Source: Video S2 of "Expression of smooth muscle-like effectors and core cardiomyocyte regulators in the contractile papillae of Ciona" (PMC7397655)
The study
The authors examine the axial columnar cells (ACCs) of Ciona robusta larvae, using gene expression and live imaging to ask what kind of cell they are and what they do around larval settlement. The papillae are three anterior organs involved in settlement and metamorphosis. Each has four ACCs at its centre, elongated cells with a finger-like apical protrusion that extends through the larval tunic.

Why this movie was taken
To image calcium in ACCs of a live larva. The embryo was electroporated with CryBG>GCamp6s, which drives the calcium indicator GCamp6s in the ACCs (shown green, brighter when calcium rises). Electroporation is mosaic, so some cells may be unlabelled. One larva was filmed by widefield epifluorescence on an inverted microscope in a coverslip-bottom dish. Single panel; the printed clock, apparently h:min:s, runs from 0 to 16 s over 48 frames, about 0.34 s apart. No scale bar; exact larval age and any stimulus are not stated.

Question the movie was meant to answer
What does calcium signal in the ACCs do over time, and does it differ between cells or parts of cells?

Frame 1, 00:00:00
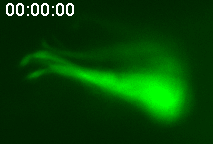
The axial columnar cells (ACCs) form the core of an adhesive papilla. They are elongated epithelial cells with broad basal bodies that taper into a shaft and end in finger-like apical protrusions reaching through the tunic toward the outside. Their exposed tips and place at the papilla centre fit a role in sensing or responding to a surface at settlement. Some work suggests they are contractile, and in that case a calcium rise could trigger shortening, as it does in muscle; calcium could equally drive secretion or signalling. GCaMP6s brightens when calcium binds its calmodulin domain, so the movie asks whether ACC calcium is steady or pulses, and whether cells act together.

At the start, one ACC or a tightly overlapping pair gives strong signal from basal body to shaft, and at least two slender, curved protrusions splay apart at the apical end. A much fainter neighbouring body and process run alongside, so probably more than one cell carries the reporter. A single frame cannot separate high calcium from more reporter or a thicker cell, and mosaic electroporation and focus add to the difference between cells. The basal body is near saturation, which could hide further rises there. Changes over time within each cell will be the real evidence.

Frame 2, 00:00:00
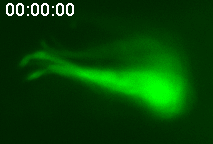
Within the first second, the basal ends of the ACCs swing together while their apical protrusions stay almost still, so the papilla core bends or tilts about its tips. The bright basal body shifts toward its faint neighbour, whose body moves the same way. The joint displacement suggests that the surrounding papilla or trunk carried the cells. A small movement of the larva, with the tips held by the tunic or touching the dish, is a likely cause, but neither contact nor muscle activity is visible here.

The ACCs do not clearly shorten, so this is not evidence of contraction. Nor is there a convincing calcium pulse: the strong cell keeps its bright body and shaft, and the broader glow of the faint neighbour could come from its body shifting in depth in widefield. A third, very faint protrusion persists beside the bright pair, supporting more than one labelled cell.

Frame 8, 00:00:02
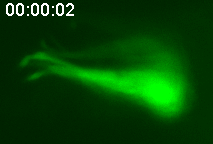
One protrusion of the bright ACC bundle gives a brief calcium pulse while the cells hold their position. At about 1.4 s GCaMP6s in the outer segment of the upper protrusion rises by nearly half between one image and the next, then fades back over about one second. In mouse sensory neurons the indicator rises in about 200 ms and decays with a time constant of about 700 ms (PMC5898788), so a fast rise and slower fall fit a real transient. The protrusion keeps its width, and the lower protrusion does not brighten with it, so refocusing is a poor explanation.

The rise weakens along the bend of the protrusion and is not seen in the shaft, so calcium probably rose locally near the apical end. The saturated basal body could hide a change.

The basal bodies stop swinging and the protrusions keep their curved, splayed posture, so the earlier displacement was a brief tilt and the pulse brings no visible shortening. Toward the apex, the bright shaft separates into two strands, each leading to its own protrusion, which favours two overlapping ACCs over one branched cell.

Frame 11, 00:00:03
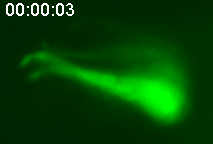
The upper protrusion of the bright bundle shows a second calcium rise as the papilla core begins another bout of rocking. Its GCaMP6s signal climbs by about a third to 3 s, one image before the larger swing, without the protrusion widening. The rise therefore is not produced by that swing, though the basal bodies had already rocked slightly and returned.

The basal ends of the ACCs then swing within about a third of a second, in the opposite direction from the first tilt. The strong body moves away from its faint neighbour's side, and the neighbour follows while the protrusions stay nearly in place. Reversible, shared motion of this kind fits passive rocking, probably from the larval trunk or surrounding papilla, with the tips restrained by the tunic or the dish. The bundle keeps its length from base to tip, so it is tilting and not contracting.

During the swing the lower protrusion dims as it widens and blurs. A faint inner strand between the two protrusions does the opposite: it starts to brighten, although its surroundings lose focus, which may be a calcium rise beginning in another protrusion. The saturated zone spreads toward the basal end, which tilt explains better than calcium.

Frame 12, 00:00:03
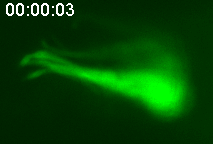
Calcium rises sharply in an inner protrusion of the bright ACC bundle. This strand, barely visible a second ago between the upper and lower protrusions, now carries nearly twice its former GCaMP6s signal along its visible length, and the upper shaft next to it brightens by about a tenth. Equally or better focused images had not shown it this strongly, so sharper focus alone does not explain its appearance. The lower protrusion only regains its earlier signal and crisp outline, as expected if its dimming was mostly defocus.

The papilla core meanwhile swings back within about a third of a second. The strong basal body returns toward its faint neighbour, which shifts the same way, while the apical tips barely move. This quick reversal without clear shortening fits passive rocking, probably driven by the larval trunk or surrounding papilla. The pulse follows the swing closely, so mechanical stimulation is possible but not shown.

The inner strand runs toward the upper tip, so my earlier pairing of two strands with two protrusions is uncertain: the bundle may hold a third cell or a branch. A very faint, hooked process beyond the faint neighbour probably belongs to another weakly labelled ACC. The basal body stays saturated and unreadable.

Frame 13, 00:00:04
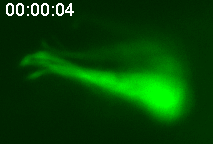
The inner protrusion is at the height of its calcium pulse: GCaMP6s there is about twice its earlier level, and the adjoining upper shaft is still slightly raised. The signal stays high although the bundle has softened and swung, which defocus would tend to reduce, so this is a convincing transient in one protrusion. The lower protrusion and the faint ACCs do not share it, and the upper protrusion is already fading from its own rise at 3 s. Calcium is therefore being controlled separately in neighbouring protrusions, probably in separate cells.

The papilla core rocks again, more gently than before. The strong basal body swings away from its faint neighbour's side, the neighbour's glow shifts the same way, and the apical protrusions stay nearly in place. The base-to-tip distance holds, so the cells are probably being carried and the calcium rise brings no visible shortening.

The saturated zone in the basal body broadens slightly, as it did on the earlier swing in this direction, which suggests tilt. Saturation prevents a test of whether the pulse reached the body.

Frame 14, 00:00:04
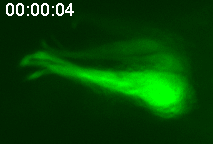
The inner protrusion's calcium pulse begins to fade. Its GCaMP6s signal is still well above baseline, by about two-thirds to four-fifths, but lower than at the peak even though the cells are now sharper. A fall during refocusing cannot be caused by defocus and supports a true decay.

The papilla core rocks back: the strong basal body moves toward its faint neighbours while the protrusions stay in place. Base-to-tip length hardly changes, so passive tilting remains more likely than contraction.

As the cells return to focus, the faint glow resolves into two separate basal bodies, one nearer the strong cell and one further out. At least two weakly labelled ACCs therefore lie beside the bright bundle. The bundle shows two streaks running from the shaft into the body, which suggests two overlapping ACCs and would make four, the full papilla complement. Three protrusions leave this bundle, however, so one cell may branch, or an apparent neighbour may not be a separate ACC.

The saturated zone in the body is larger now, and sharper focus probably concentrates the light there, but a calcium rise in the body cannot be excluded.

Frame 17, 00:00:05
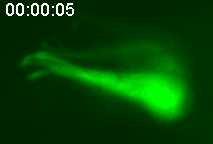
Calcium in the inner protrusion returns most of the way to rest. GCaMP6s there falls stepwise to about a third above baseline over one second, while the upper protrusion also declines slightly and the lower one shows only a small change. This slow fall in one strand, beside a nearly steady neighbour, fits the end of a calcium transient and not a common loss of focus.

The papilla core tilts again near the end. The basal bodies first lose their crisp edges with almost no sideways shift, and then swing away from their faint neighbours' side within about a third of a second. The faint glow shifts the same way, while the protrusions stay sharp and in place. The basal ends therefore probably move in depth as well as sideways, pivoting in three dimensions about restrained tips. Base-to-tip length changes little, which again favours carriage by the larval trunk or papilla over ACC contraction.

The saturated zone in the basal body shrinks with the blur and expands again on the swing, to about its earlier size. Changing focus and overlap of bright cells could produce this, although calcium in the body remains unreadable.

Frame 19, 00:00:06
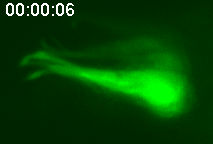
The apical calcium signals settle. GCaMP6s in the inner protrusion falls to within about an eighth of its level before the pulse, so the transient that began between 3 and 4 s has lasted roughly two and a half seconds. The upper protrusion is also at its lowest so far, even though the cells are coming into sharper focus. The lower protrusion regains a little signal with that focus.

The papilla core rocks back: the strong ACCs' basal bodies swing toward their faint neighbours, mostly within the last third of a second, while the protrusions hold their curved posture. The faint bodies shift the same way and separate again into two, as they did after the previous swing in this direction. This fits a tilt that carries the whole group through the focal plane, probably driven by the trunk or surrounding papilla. Base-to-tip length barely changes, so contraction remains unsupported.

The two streaks in the shaft sharpen, which refocusing explains. The saturated core is slightly smaller and is bordered by a dimmer basal rim, perhaps the edge of the second overlapping cell. Sustained high calcium in the body is possible, but strong reporter expression and cell thickness would look the same.

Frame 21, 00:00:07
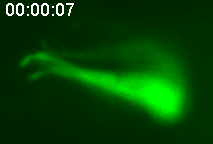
The upper protrusion starts another calcium rise: its GCaMP6s signal climbs by about a fifth in a third of a second and by about 40 percent in two-thirds. The climb begins before the next swing and continues through it, while the lower protrusion dims, so a shared change of focus does not account for it. The inner protrusion also brightens modestly during the swing, though blur from its neighbours makes that less certain.

The papilla core tilts once more. The strong ACCs' basal bodies first soften almost in place, then swing away from their faint neighbours' side within about a third of a second. This matches the order seen around 5 s and again suggests that the trunk or surrounding papilla rocks the cells about restrained tips. Base-to-tip length does not fall, so the calcium rise is not accompanied by shortening.

The saturated zone covers a larger part of the basal body and fills much of the dimmer rim. Calcium may have risen in the second overlapping cell, but the two bodies may simply have come to overlap as they tilted. The two faint bodies blur into one weaker glow, so no calcium rise is shared across the group.

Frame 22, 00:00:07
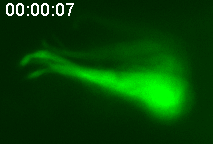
The upper protrusion reaches the peak of its calcium rise, about half above its level one second ago, and its bend toward the shaft now brightens too. The tip had already been climbing over the previous images, so the brighter zone extends toward the shaft as the pulse develops. The lower protrusion recovers only the slight dimming caused by defocus, and the inner one has begun to fall, so neighbouring protrusions again differ.

The papilla core starts to rock back. The strong ACCs' basal bodies move part of the way toward their faint neighbours while the protrusions stay nearly in place, and base-to-tip length barely changes. The cells are probably being carried by the trunk or surrounding papilla rather than contracting.

The return undoes the last change in the basal body: the saturated zone withdraws from the basal end and the dimmer rim reappears. So fast a loss, timed with the swing, makes a calcium rise in the second cell's body less likely than I allowed. Changing overlap and focus explain it better, although saturation still hides the core. The faint glow separates into two bodies again, and the distant hooked process sharpens with it.

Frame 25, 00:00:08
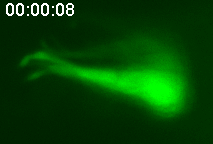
Calcium in the upper protrusion declines over about a second: its GCaMP6s signal falls by about a fifth from its peak, most of it while the cells are coming into better focus. Refocusing should have made the protrusion brighter, so this is probably the decay of the pulse that peaked at about 7 s. The inner protrusion also returns close to rest.

The papilla core finishes rocking toward the faint neighbours, then appears to move in depth. In the first third of a second, the strong ACCs' basal bodies swing that way and sharpen, as do their two faint neighbours. They then hold their sideways position and, in the last third of a second, lose their crisp edges. The tips stay in place and base-to-tip length barely changes, so carriage by the trunk or surrounding papilla still explains the motion better than contraction.

The basal bodies, unlike the protrusions, follow focus: the saturated zone and shaft streaks strengthen as the cells sharpen, then weaken with the blur, faster than this indicator usually dims. The hooked process and fine apical strands fade at the same moment, and the lower protrusion softens, so the apex may shift in depth too.

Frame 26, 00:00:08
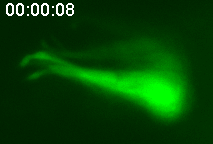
The papilla core tilts back, with the strong ACCs' basal bodies swinging away from their faint neighbours' side in under a second. The neighbours' glow shifts the same way while the protrusions hold their posture. Base-to-tip length is kept, or grows very slightly, the opposite of what contraction would produce, so the trunk or surrounding papilla is still probably carrying the cells.

The GCaMP6s saturated zone spreads basally and fills most of the dimmer rim, as it did on the swing at 7 s. This time the fine apical strands, the hooked process and the outline of the faint bodies sharpen, so blur alone does not explain the spread. Changing overlap of the two bright cells as they tilt remains the likeliest cause, since the 7 s spread reversed with the return swing. A calcium rise confined to the bodies cannot be excluded, but the shaft brightens only slightly, the protrusions mainly sharpen, and the faint cells show no shared rise.

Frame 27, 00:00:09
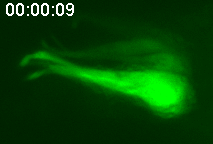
Calcium probably rises in the bend and upper strand of the upper protrusion. GCaMP6s at the bend is about 15 percent higher than in the similarly sharp view at 8 s, whereas the lower protrusion has only recovered its level from then. Focus therefore explains the lower protrusion, but not all of the brightening in the upper one. This small rise is strongest behind the tip, unlike the earlier pulses, which were strongest in the outer segment.

The papilla core tips back and comes into better focus. The strong ACCs' basal bodies shift toward their faint neighbours, while the protrusions keep their position and curve and base-to-tip length barely changes. This fits a movement probably imposed by the trunk or surrounding papilla, rather than contraction.

The dimmer basal rim reappears as the saturated zone withdraws from that edge, undoing the spread at 8 s as happened after 7 s. A calcium rise confined to the bodies, which I left open at 8 s, is therefore less likely. The rim now shows fine, nested curves, perhaps the basal margin of the second overlapping cell or folds in the basal surface. The shaft streaks, faint bodies and hooked process sharpen together, which points to focus.

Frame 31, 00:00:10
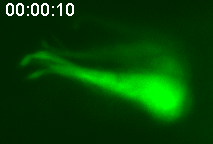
The upper protrusion's small calcium rise fades while the papilla core rests. Over about a second GCaMP6s falls by roughly a seventh at the tip and bend, although the basal bodies stay nearly still and mostly in focus. The lower protrusion, shaft and faint bodies stay almost steady, so this decline belongs to one protrusion and is neither general bleaching nor defocus.

Within the last third of a second, the strong ACCs' basal bodies swing abruptly away from their faint neighbours' side and blur. The neighbours' glow shifts the same way, the protrusions stay in place, and base-to-tip length does not fall. The trunk or surrounding papilla probably carries the cells again, with the basal ends also moving in depth. During this swing the outer segment of the upper protrusion brightens again by about a sixth, while the lower protrusion dims, so a new calcium rise may be starting there. No rise in that protrusion preceded the swing, which weakens the idea that its calcium triggers the movement.

The nested curves in the basal rim persist through the rest, so they may be real structure. As the cells tilt, the curves vanish and the saturated zone spreads into the rim, as on earlier swings this way, fitting overlap and defocus.

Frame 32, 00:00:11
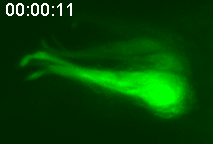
The outer segment of the upper protrusion gives another clear calcium pulse. GCaMP6s there is now about a third above its level at rest before the swing, in a similarly sharp view. The lower protrusion has only returned to its former brightness and the shaft is no brighter than before, so the pulse is local to one protrusion. The rise began during the swing and is highest now, which would fit a response to the movement, but earlier rises did not keep a fixed order with the swings.

The papilla core rocks back: the strong ACCs' basal bodies swing toward their faint neighbours, which shift the same way and separate again into two bodies. The protrusions keep their curved posture, and base-to-tip length is kept, so the trunk or surrounding papilla still probably carries the cells, with no sign of contraction even as calcium rises.

The return undoes the apparent spread in the basal body. The saturated zone withdraws from the basal margin, and the dimmer rim with its nested curves reappears with the shaft streaks and hooked process, which refocusing explains. A faint fringe also borders the shaft and outer basal end, so light bent by surrounding tissue could produce some of the nested curves.

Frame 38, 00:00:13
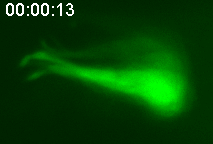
Calcium in the upper protrusion decays during the longest clear rest. GCaMP6s in its outer segment falls smoothly by about a third over two seconds, while the basal bodies hold still and sharp for most of that time. The lower protrusion, shaft and faint bodies stay nearly steady until the final blur. With position and focus constant, this is the cleanest evidence that the protrusion's changes are real calcium transients, and that one protrusion can signal without its neighbours.

The basal end then abruptly moves out of focus. In the last third of a second the strong ACCs' basal bodies blur with only a slight sideways shift, and the two faint bodies merge into one glow. The protrusions stay in place and fairly crisp, so the basal ends probably move in depth about restrained tips, as at the start of the 5 s and 7 s swings. Base-to-tip length shows no clear shortening, so carriage by the trunk or papilla remains likelier than contraction.

The calcium was falling when this movement began, so no visible rise triggered it, though the saturated core could hide one. The shaft streaks soften and the nested basal curves vanish together, as expected from defocus.

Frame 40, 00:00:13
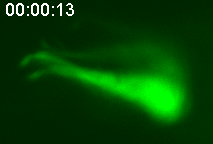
The papilla core comes back into focus in place, then swings within about a third of a second. The strong ACCs' basal bodies first regain their shaft streaks and nested basal curves with almost no sideways shift, then move away from their faint neighbours' side and blur again, and the neighbours' glow shifts the same way. The protrusions keep their place and curve, and base-to-tip length is kept or slightly longer, so the trunk or surrounding papilla probably carries the cells and contraction remains unsupported. Because focus returned before the swing, the blur in my last note was a separate brief movement in depth and not the swing's first phase.

The saturated GCaMP6s zone is larger than in the similarly blurred state before, and fills most of the basal rim. Defocus alone therefore does not explain it; the two bright cells overlapping as they tilt probably does, as on earlier swings this way, but a calcium rise confined to the bodies remains possible. The shaft gains little, and the lower protrusion and faint bodies dim, so no rise reaches the tips or is shared.

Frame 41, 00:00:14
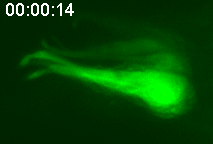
The papilla core rocks back within a second or less. The strong ACCs' basal bodies swing toward their faint neighbours, which shift the same way and separate again into two bodies, while the protrusions hold their place and curve. Base-to-tip length barely changes, so the trunk or surrounding papilla still probably carries the cells, with no sign of contraction.

The return undoes the spread I left open at 13 s: the saturated GCaMP6s core draws back from the basal margin and the dimmer rim with nested curves reappears. This repeats the sequences after 7, 8 and 10 s, so changing overlap and focus explain the spread better than a calcium rise in the bodies. The shaft streaks, lower protrusion and hooked process sharpen together, which indicates refocusing. The still-saturated core remains unreadable.

One detail exceeds refocusing slightly. The short protrusion of a faint ACC, beside the upper protrusion, is brighter than in any earlier view, by about a tenth over the sharp rests. This could be the start of a calcium rise in that cell, but it is too small to be sure of from one image.

A faint fringe again follows the shaft and basal end beyond the cell outline, so some of the nested curves are probably optical.

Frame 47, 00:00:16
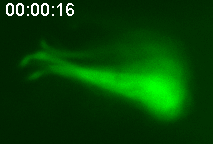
A faint ACC fires the largest calcium pulse seen here. GCaMP6s in its short protrusion climbs over about 1.4 s to more than twice its resting level by 15 s, then starts to fall. The tip brightens first, the adjoining process follows about a third of a second later, and the rise spreads basally while weakening; little reaches the faint basal bodies. This pattern fits calcium entry or release near the apical end, spreading toward the cell body. The large protrusions of the bright bundle do not share it, and the earlier sharp rests never showed it, so refocusing is not an adequate explanation.

The papilla core meanwhile twice moves briefly in depth with little sideways swing. The strong ACCs' basal bodies rest, blur within a third of a second, recover the same position and outline by the next frame, rest again, then blur more deeply. The calcium rise began before either blur, so it was not caused by them. Base-to-tip length shows no clear shortening, and the movement is probably imposed by the larval trunk or papilla.

The saturated core shrinks at each blur and had fully returned after the first, too fast for this indicator, so the bodies follow focus. By the last frame the tips soften too, which exaggerates the fall in the faint protrusion.

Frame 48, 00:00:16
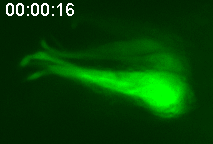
The faint ACC's calcium pulse is fading but not over. With the tips sharp again, its short protrusion still carries about two-thirds more GCaMP6s signal than at rest, below the peak near 15 s, and the adjoining process is falling too. Comparing views of similar focus on either side of the last blur shows a true decline, so the decay takes more than a second, as expected for this indicator.

The papilla core returns to focus from its deepest blur with little sideways shift, so the last movement, like the one before it, was a brief excursion in depth. The strong ACCs' basal bodies regain their outline within about a third of a second, the two faint bodies separate again, and the tips sharpen without changing posture. Base-to-tip length is essentially unchanged, so the cells were carried by the larval trunk or papilla, and the pulse has brought no visible shortening.

The saturated core expands and the shaft streaks strengthen. The faint hooked process and basal curves reappear at the same moment, and the core returns to about its size before the blur, so refocusing is the simpler explanation there. The bright bodies remain saturated, so whether apical pulses reach them cannot be read.

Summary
The ACCs form the papilla core: broad basal bodies taper into shafts ending in curved apical protrusions. A bright overlapping bundle with three visible protrusions (upper, inner and lower) lies beside at least two much fainter cells.

From 0 to about 14 s, the basal ends rocked repeatedly about nearly stationary tips, with swings at roughly 1, 3, 4, 5, 7, 8, 10 and 13 s separated by rests. Several excursions, including those near 13 and 16 s, were mainly in depth. Neighbouring cells moved together and base-to-tip length varied by less than 2 percent. The larval trunk or surrounding papilla therefore probably carried the ACCs while the tunic or dish restrained their tips. Neither source nor contact is visible, and I saw no contraction.

Calcium pulsed in individual protrusions. The upper protrusion rose by about a third to a half at 1.4, 3, 7 and 10–11 s, with a smaller rise near 9 s. The inner one nearly doubled at 4 s and faded by 6 s. A faint cell's short protrusion more than doubled between 14 and 15 s and was still raised at the end. Changes in the bright basal bodies mostly followed tilt and focus.

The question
GCaMP6s does change over time, and differently in neighbouring protrusions. Pulses rise within about a third of a second to 1.4 s and fade over one to a few seconds. The best evidence is the rest at 11–12 s: the upper protrusion declines smoothly while position, focus, the lower protrusion and the shaft stay steady. The lower protrusion shows no clear pulse, only a slow loss of about 15 percent that bleaching could explain.

Signals also differ within cells. Pulses are strongest in the protrusions and weaken toward the shaft. In the faint cell, the tip brightens first and the adjoining process follows. Saturation hides changes in the bright basal bodies, and the steady brightness differences between cells may reflect mosaic expression, thickness or overlap.

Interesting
1. Calcium starts apically in the faint cell at 14–15 s and fades on its way toward the body. The exposed protrusion could be a sensory compartment. I am confident of the pulse, moderately so of its direction. Fast volumetric imaging with a calcium-insensitive red protein, at lower exposure, would test whether it reaches the body.

2. Many rises fall near movements, but in no fixed order: the upper protrusion rises just before the swings at 3 and 7 s and during the one at 10 s. Movements are so frequent that chance cannot be excluded. Touching a papilla with a glass rod is known to raise its calcium (PMC12176390), so mechanical loading is plausible. Calcium imaging of anaesthetised larvae, with and without controlled touch, would separate cause from coincidence.

3. The pulses bring no visible shortening, although ACCs are reported to extend or contract (PMC10962819). Calcium may act locally, for example in sensing or secretion, or contraction may need a longer or whole-cell rise. Longer imaging with cell length measured alongside calcium would test this.

4. The upper, inner and lower protrusions signal separately. They may belong to three ACCs or to branches with local calcium control. Membrane labels of different colours in single ACCs would assign them.

